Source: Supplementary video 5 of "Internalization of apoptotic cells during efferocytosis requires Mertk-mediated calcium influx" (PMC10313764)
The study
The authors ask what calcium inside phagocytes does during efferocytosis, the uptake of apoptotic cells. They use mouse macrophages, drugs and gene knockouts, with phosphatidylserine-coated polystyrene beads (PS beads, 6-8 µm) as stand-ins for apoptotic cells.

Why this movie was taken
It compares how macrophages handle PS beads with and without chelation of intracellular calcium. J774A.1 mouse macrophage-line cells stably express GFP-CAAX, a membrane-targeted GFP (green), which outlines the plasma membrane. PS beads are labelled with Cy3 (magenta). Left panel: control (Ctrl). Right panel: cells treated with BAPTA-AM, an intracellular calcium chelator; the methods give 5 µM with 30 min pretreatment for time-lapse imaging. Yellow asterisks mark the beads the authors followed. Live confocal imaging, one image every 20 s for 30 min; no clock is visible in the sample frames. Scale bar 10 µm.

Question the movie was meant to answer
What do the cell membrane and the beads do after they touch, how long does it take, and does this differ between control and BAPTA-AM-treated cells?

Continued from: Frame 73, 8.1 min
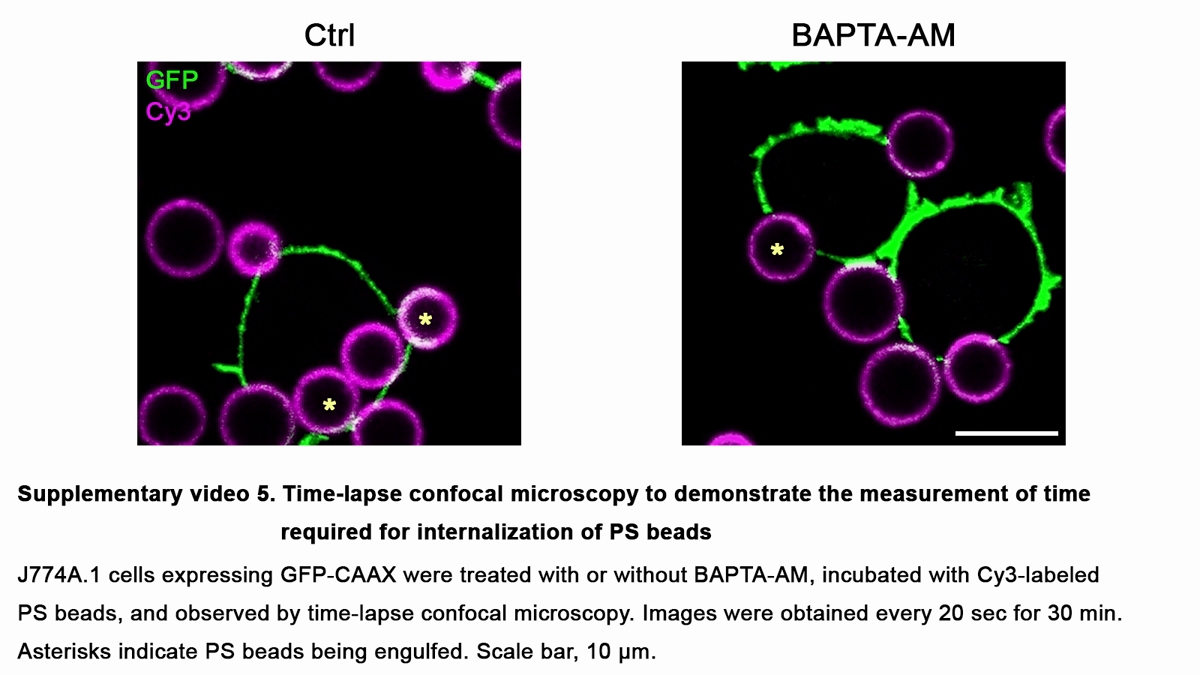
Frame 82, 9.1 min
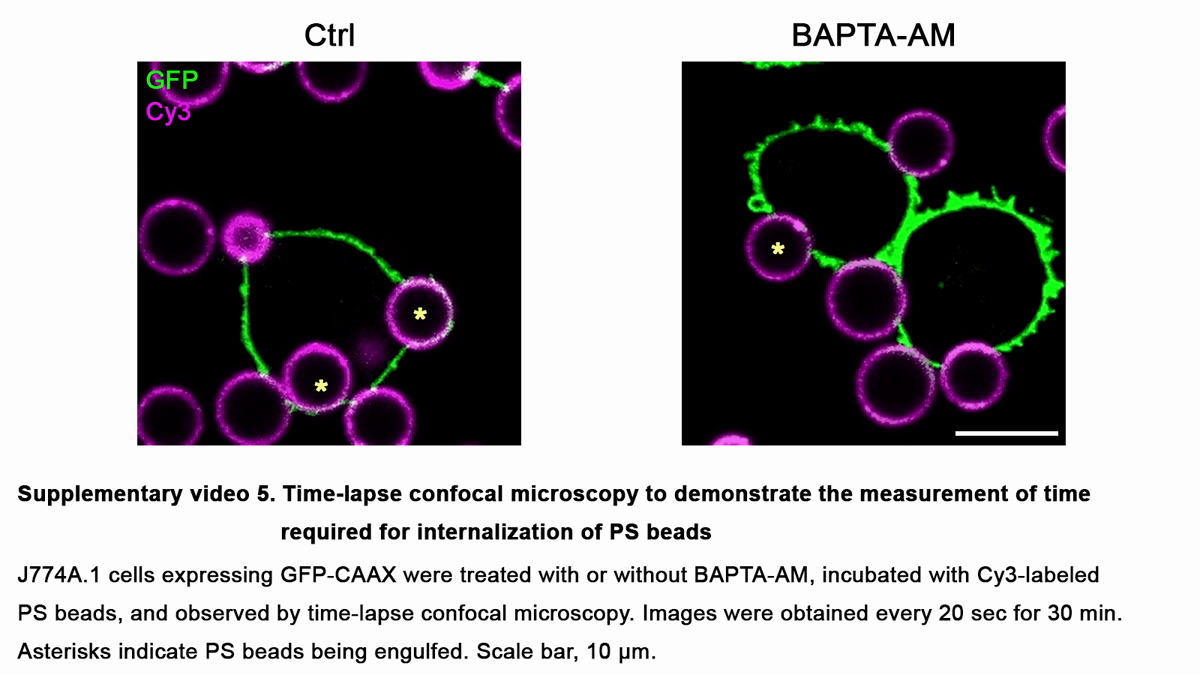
The control macrophage is sealing its second bead in while its third cup advances. At the lower margin, GFP-CAAX forms a nearly continuous line outside the bead by 8.8 min, as the ruffle beneath it collapses. By 9.1 min the bead lies about 1 µm deeper relative to neighbouring beads, making internalisation likely, though out-of-plane closure is unseen. The first internalised bead drops to a faint blur between 9.0 and 9.1 min, leaving continuous membrane across its former site. It has moved vertically without pulling the surface along, as expected of a detached phagosome.

On the far-flank bead, GFP shifts from the upper and lower sides at 8.4 min to the outer face by 8.8 min, consistent with cup lips spreading outward along the phosphatidylserine. Meanwhile GFP fades from the cup's base, bright at 8.1 min, while the bead still protrudes, so the probe may thin there before sealing, although the section also moves toward the bead's equator. Coverage remains patchy, so the cup may still be open.

In the BAPTA-AM panel, the larger cell's sheet collapses into short spikes. The upper cell makes a closed loop beside its followed bead, yet no cup surrounds it.

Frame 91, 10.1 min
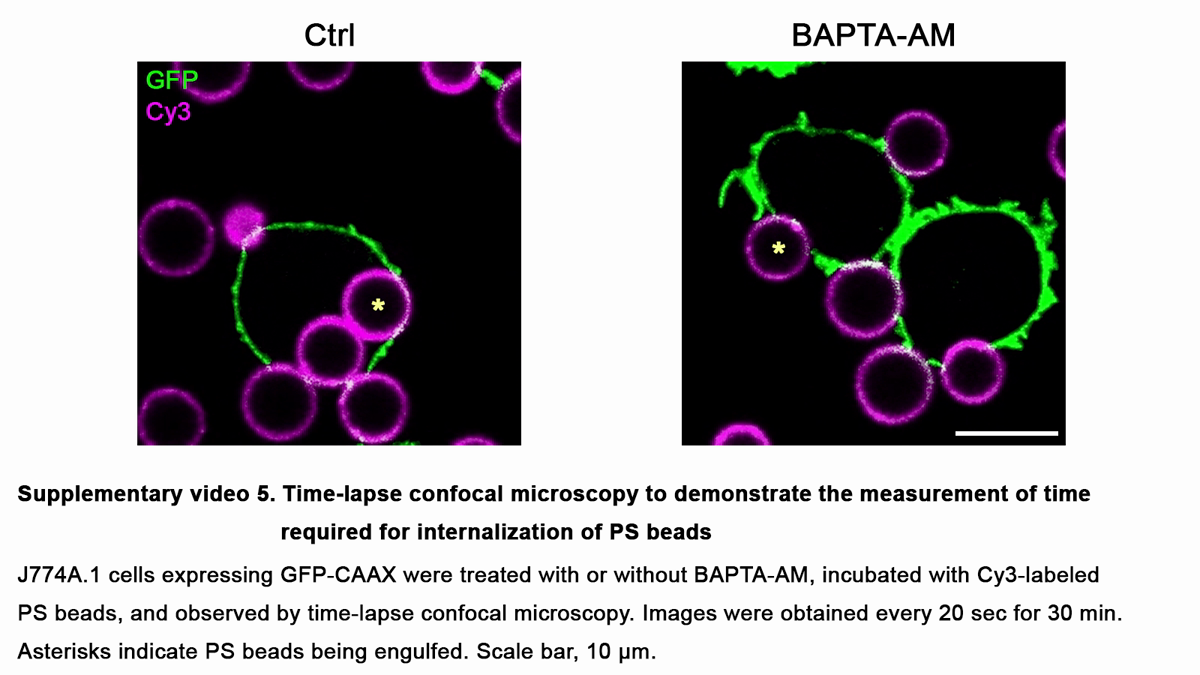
The control macrophage finishes drawing in its third bead, again about two minutes after cup growth began. At 9.4 min, GFP-CAAX thickens into a ruffled cap over the bead's outer face, filling the gaps I noted. By 9.8 min the cap has thinned to a smooth line with one ruffle at its upper edge, and by 10.1 min the bead lies about 4 µm deeper with membrane outside it. Actin-driven lips probably met and then disassembled, while contraction pulled the bead inward; sealing out of plane remains unseen.

The second bead loses its asterisk by 9.4 min and moves inward to touch the third, behind a membrane line that supports its uptake. The two outside beads flanking that site come about 3 µm closer, suggesting the margin between them shortens. The shoulder bead stays bound.

The BAPTA-AM-treated upper cell loses its loop by 9.4 min. At 9.8 min a short lip of GFP-CAAX lies along one flank of its followed bead, but by 10.1 min it has gone and a hooked sheet stands above the bead, curving away rather than wrapping it. Membrane can thus touch the coat without its spread being sustained: the bead neither moves nor gains a cup.

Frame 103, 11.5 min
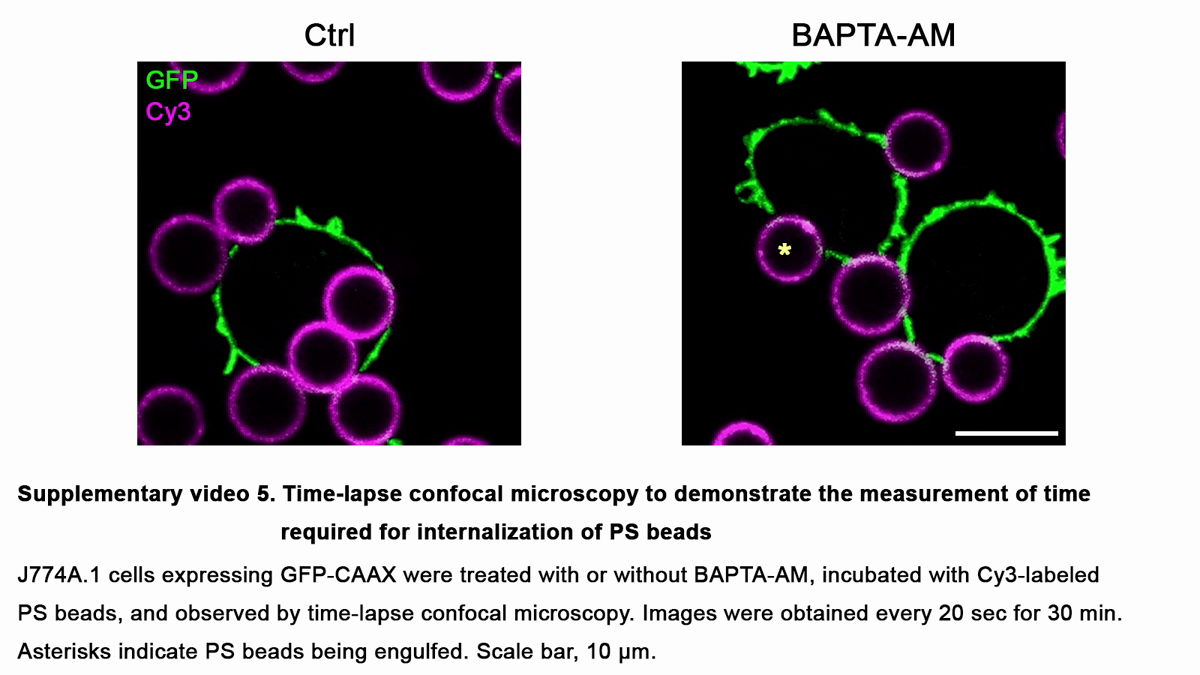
The control macrophage has finished with its third bead and turns to new surface. The authors' asterisk leaves that bead by 10.3 min, and by 11.5 min the bead has shifted about 2 µm inward, though much of this is the whole cell sliding toward its opposite flank. GFP-CAAX fades over the bead's outer face, so sealing rests on the asterisk and earlier cap rather than an unbroken membrane line. On the opposite flank, a thickening at 10.6 min becomes forked spikes by 11.2 min, so three apparent uptakes have not exhausted protrusive membrane. That flank also contacts another bead by 11.2 min, as cell and bead approach each other. The shoulder bead returns to its wide section, still bound and plainly outside.

The BAPTA-AM-treated upper cell folds its hooked sheet into a loop by 10.6 min, then breaks it into short spikes. The thick seam with its neighbour thins, probably as the pair peel partly apart. The followed bead shifts up to 1 µm cellward without a cup, so ruffling continues here without becoming engulfment.

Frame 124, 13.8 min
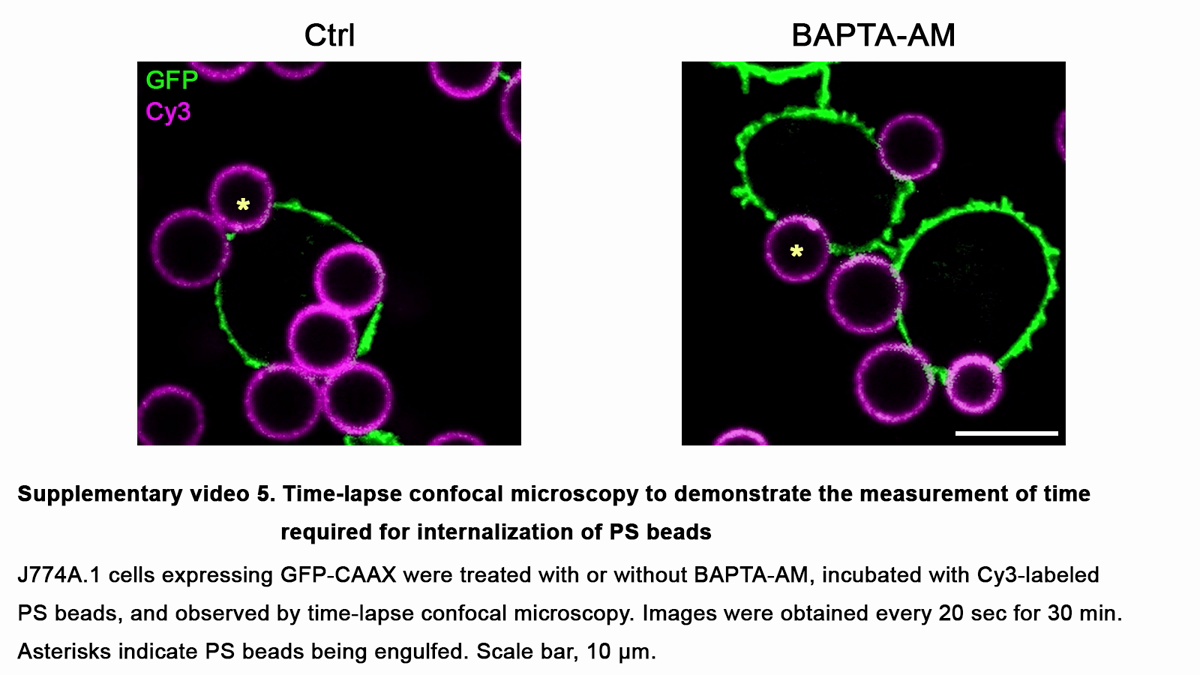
The control macrophage is between uptakes, with its next target attached but not yet wrapped. The shoulder bead gains the authors' asterisk just before 13.8 min, yet GFP-CAAX meets it only at its base and no cup arms are visible. The mark probably anticipates engulfment or reflects events outside this section. Having stayed bound since the start, this bead suggests that phosphatidylserine binding alone does not set when a cup forms; local signalling or available membrane may.

The opposite flank raises spikes that collapse by 12.2 min, then a forked process beside an outside bead at 13.5 min. That bead and its neighbour across the lower margin draw together by about 2 µm between 12.1 and 13.8 min, partly before the process appears and most quickly as it disappears, so shortening of the membrane between them explains this better than a push or pull by the process. Neither bead is enclosed. The two beads in the section remain inside.

The BAPTA-AM-treated upper cell keeps making short projections, and a third cell reaches its crown with a thin process by 13.8 min. Its followed bead lies about 1 µm farther cellward, but its outer face remains bare.

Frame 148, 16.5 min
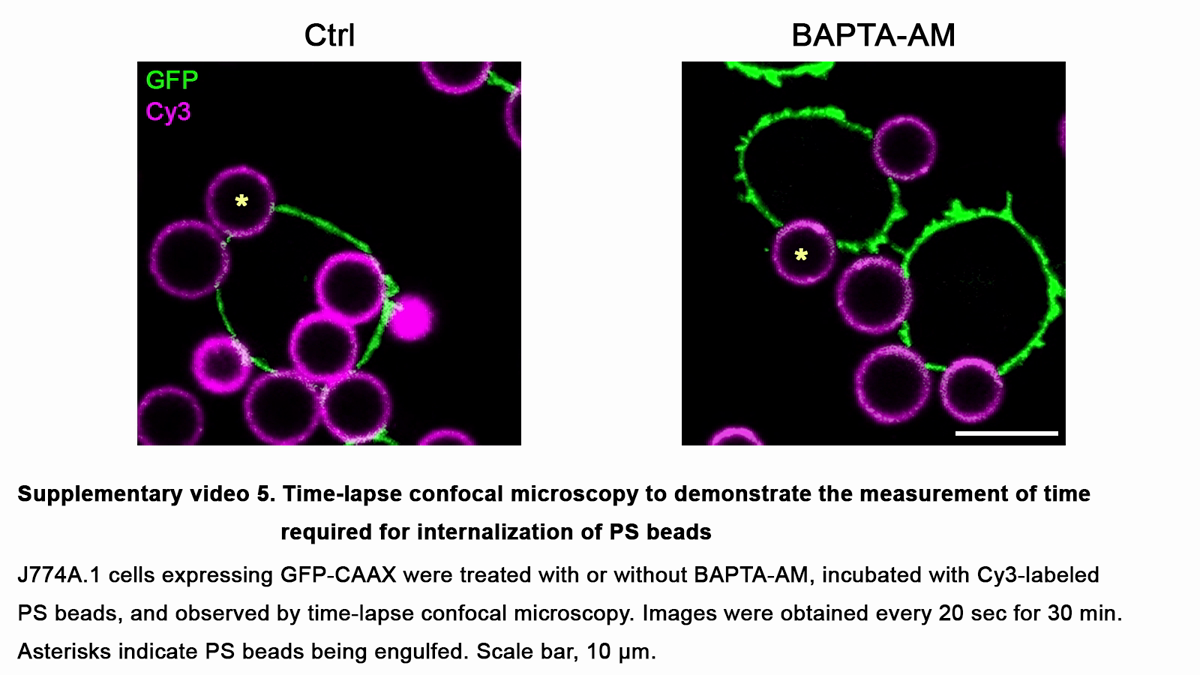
The control macrophage meets two new beads at its surface while its marked bead still waits. The newcomers grow from faint blurs (one from 14.3 min, the other by 15.2 min) into bright discs, as expected of beads entering the section vertically and cut near their caps, so the cell did not pull them in sideways. Their contact becomes active late. Between 16.1 and 16.5 min, GFP-CAAX overlaps the cell-facing side of one, and a ruffle rises against the other, which has barely moved. Phosphatidylserine recognition probably triggers actin locally, though these could be chance ruffles; neither is yet a cup. The ruffle also passes outside the third bead, supporting its uptake. The shoulder bead remains uncovered almost three minutes after being marked.

In the BAPTA-AM panel, the third cell's process withdraws by 15.2 min and the larger cell raises a spike by 16.1 min. The followed bead shifts about 0.5 µm cellward, roughly as its neighbour does, so this is weak evidence for engulfment; its outer face lacks continuous membrane.

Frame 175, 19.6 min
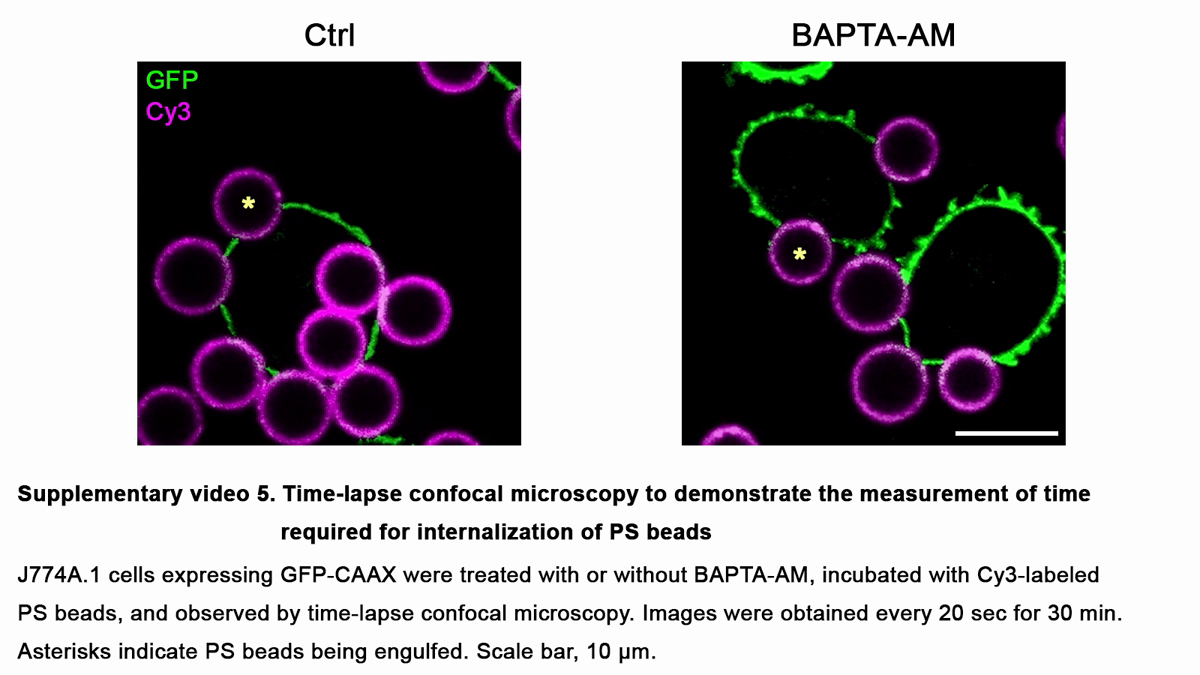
The control macrophage holds its two newest beads without building cups around them, even though both now show their wide sections. At the far-flank bead, GFP-CAAX broadens along the contact by 17.1 min, then thins to a narrow overlap by 19.6 min without arms climbing the bead. The other bead also remains outside, so the late contact activity I noted was probably adhesion or passing ruffles. Two ruffles on the upper margin, one next to the marked bead, swell by 18.0 min but flatten by 18.5 min; that bead still interrupts the outline with its outer face bare. Earlier cups finished within about two minutes of starting, so the delay lies before cup growth. Spare membrane may be running short after three uptakes, but signalling could equally be limiting.

In the BAPTA-AM panel, the larger cell raises a hook by 18.0 min and a closed loop by 19.1 min, then returns to short spikes as it separates further from its neighbour. The followed bead barely moves and stays uncovered. With the control idle too, this interval says little about calcium.

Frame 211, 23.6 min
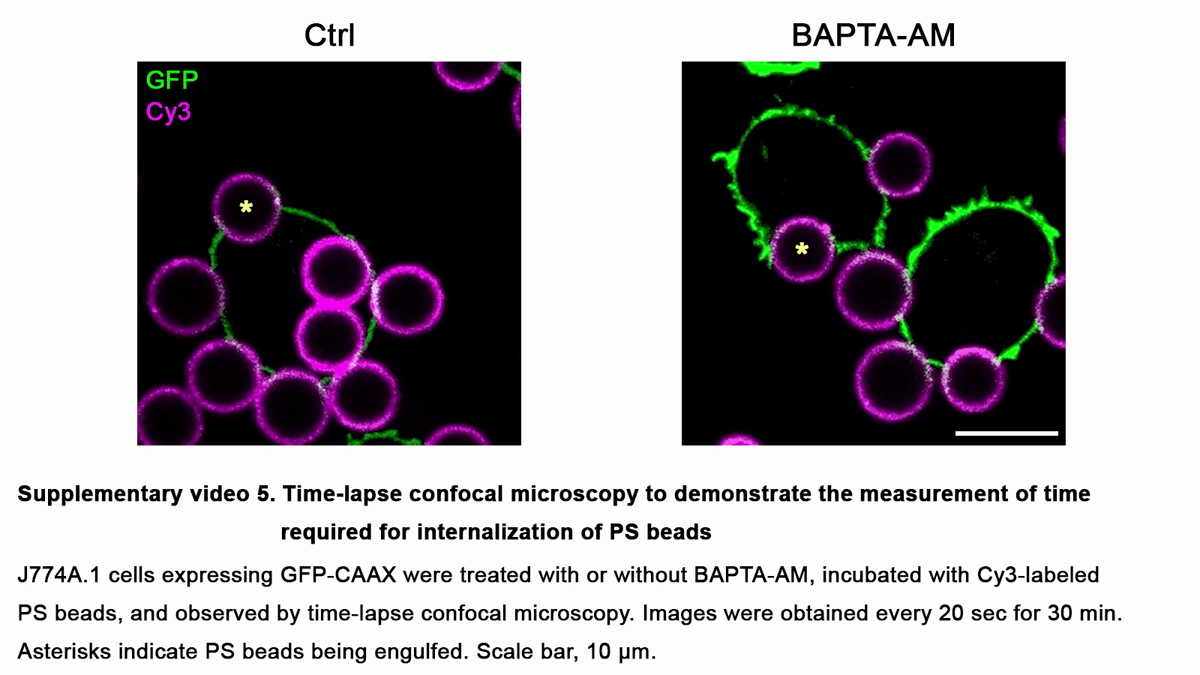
The control macrophage remains between uptakes. Its marked bead now seats with GFP-CAAX overlapping both flanks near its base, but it has moved only about 0.5 µm and its outer face stays bare, so this is a somewhat broader contact, not yet a cup. The outline is smooth and nearly free of ruffles, which fits low protrusive activity as the cause of the delay. The upper internalised bead shifts about 1.5 µm inward while a neighbouring outside bead stays at the surface, further supporting its uptake.

The BAPTA-AM-treated upper cell may at last be starting to cup its followed bead. It throws out a loop on its far shoulder at 20.9 min that is gone by 21.6 min, but at 22.2 min a small lip stands beside the bead, and by 23.6 min thick, spiky membrane runs down that flank to about mid-bead. It could still be a passing ruffle. The larger cell binds another bead from 20.9 min, with GFP persisting at the contact, so chelation leaves adhesion intact.

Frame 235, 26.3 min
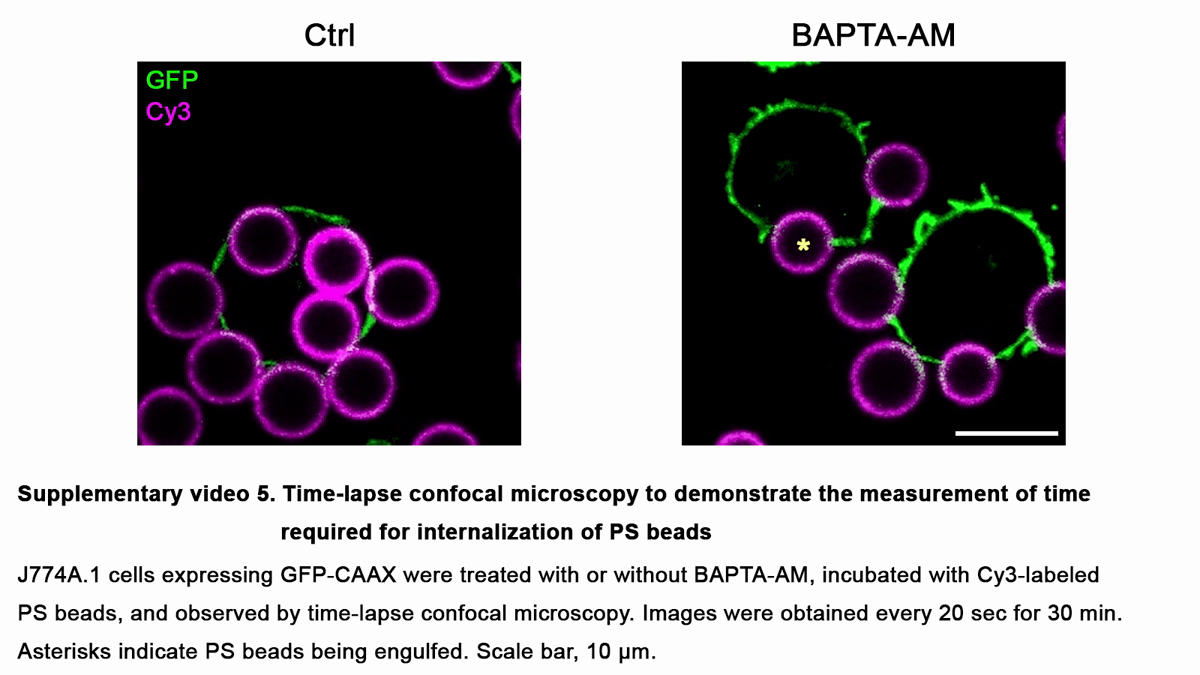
The control macrophage finally engulfs its long-bound shoulder bead, its fourth apparent uptake. GFP-CAAX reaches the bead's outer face by 24.0 min and spans it by 24.5 min, within about 40 s of that face being bare, as a thick ruffle rises over one side; by 24.9 min this has opened into a forked process with membrane arching over the bead. The fork is gone by 25.4 min, leaving a smoother margin. By 26.3 min the bead sits about 3.5 µm deeper and its asterisk has gone, while the beads outside hardly move. Actin-driven lips probably spread quickly, met and disassembled as slower contraction drew the bead inward, though GFP over its outer face is patchy and sealing out of plane is unseen. From cup to apparent uptake again takes about two minutes after a wait of over 20, so initiation was the slow step. Membrane shortage now looks less likely as its cause.

In the BAPTA-AM-treated upper cell, the spiky membrane beside the followed bead thins by 24.5 min without closing. The contact gained during that episode is kept, however: cytoplasm borders nearly two-fifths of the bead's circumference, against about three-tenths at 19.6 min. The outer face is still bare, while the larger cell keeps ruffling.

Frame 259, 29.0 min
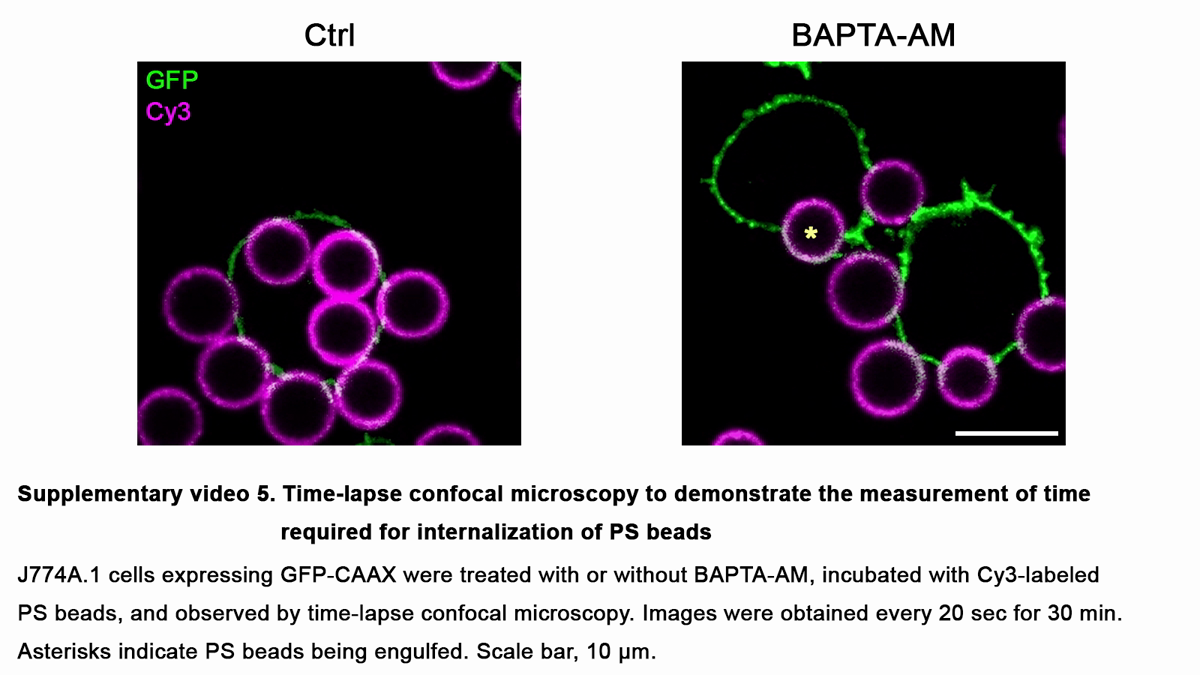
The BAPTA-AM-treated upper cell finally wraps its followed bead, after holding it for about 28 minutes. GFP-CAAX appears on part of the bead's outer face by 28.1 min, a small lip stands off that side at 28.5 min, and by 29.0 min membrane overlaps most of the outward margin while the bead lies about 1.5 µm deeper. Actin-driven lips probably advanced along the phosphatidylserine, as in the control, and this last spread over the outer face took about a minute, little slower than in the control's shoulder bead. Sealing is unproven and the asterisk remains. Calcium chelation therefore doesn't abolish cup growth in this cell; most of the delay precedes it. However, the control's shoulder bead waited over 20 minutes too, so this pair of cells cannot establish that chelation caused the delay.

The larger treated cell extends a sheet that touches the upper cell's other bead by 28.5 min, so both cells now contact it.

The control macrophage makes no new cup. It shifts about 1.5 µm together with its attached beads, and membrane now runs outside its fourth bead, supporting that uptake.

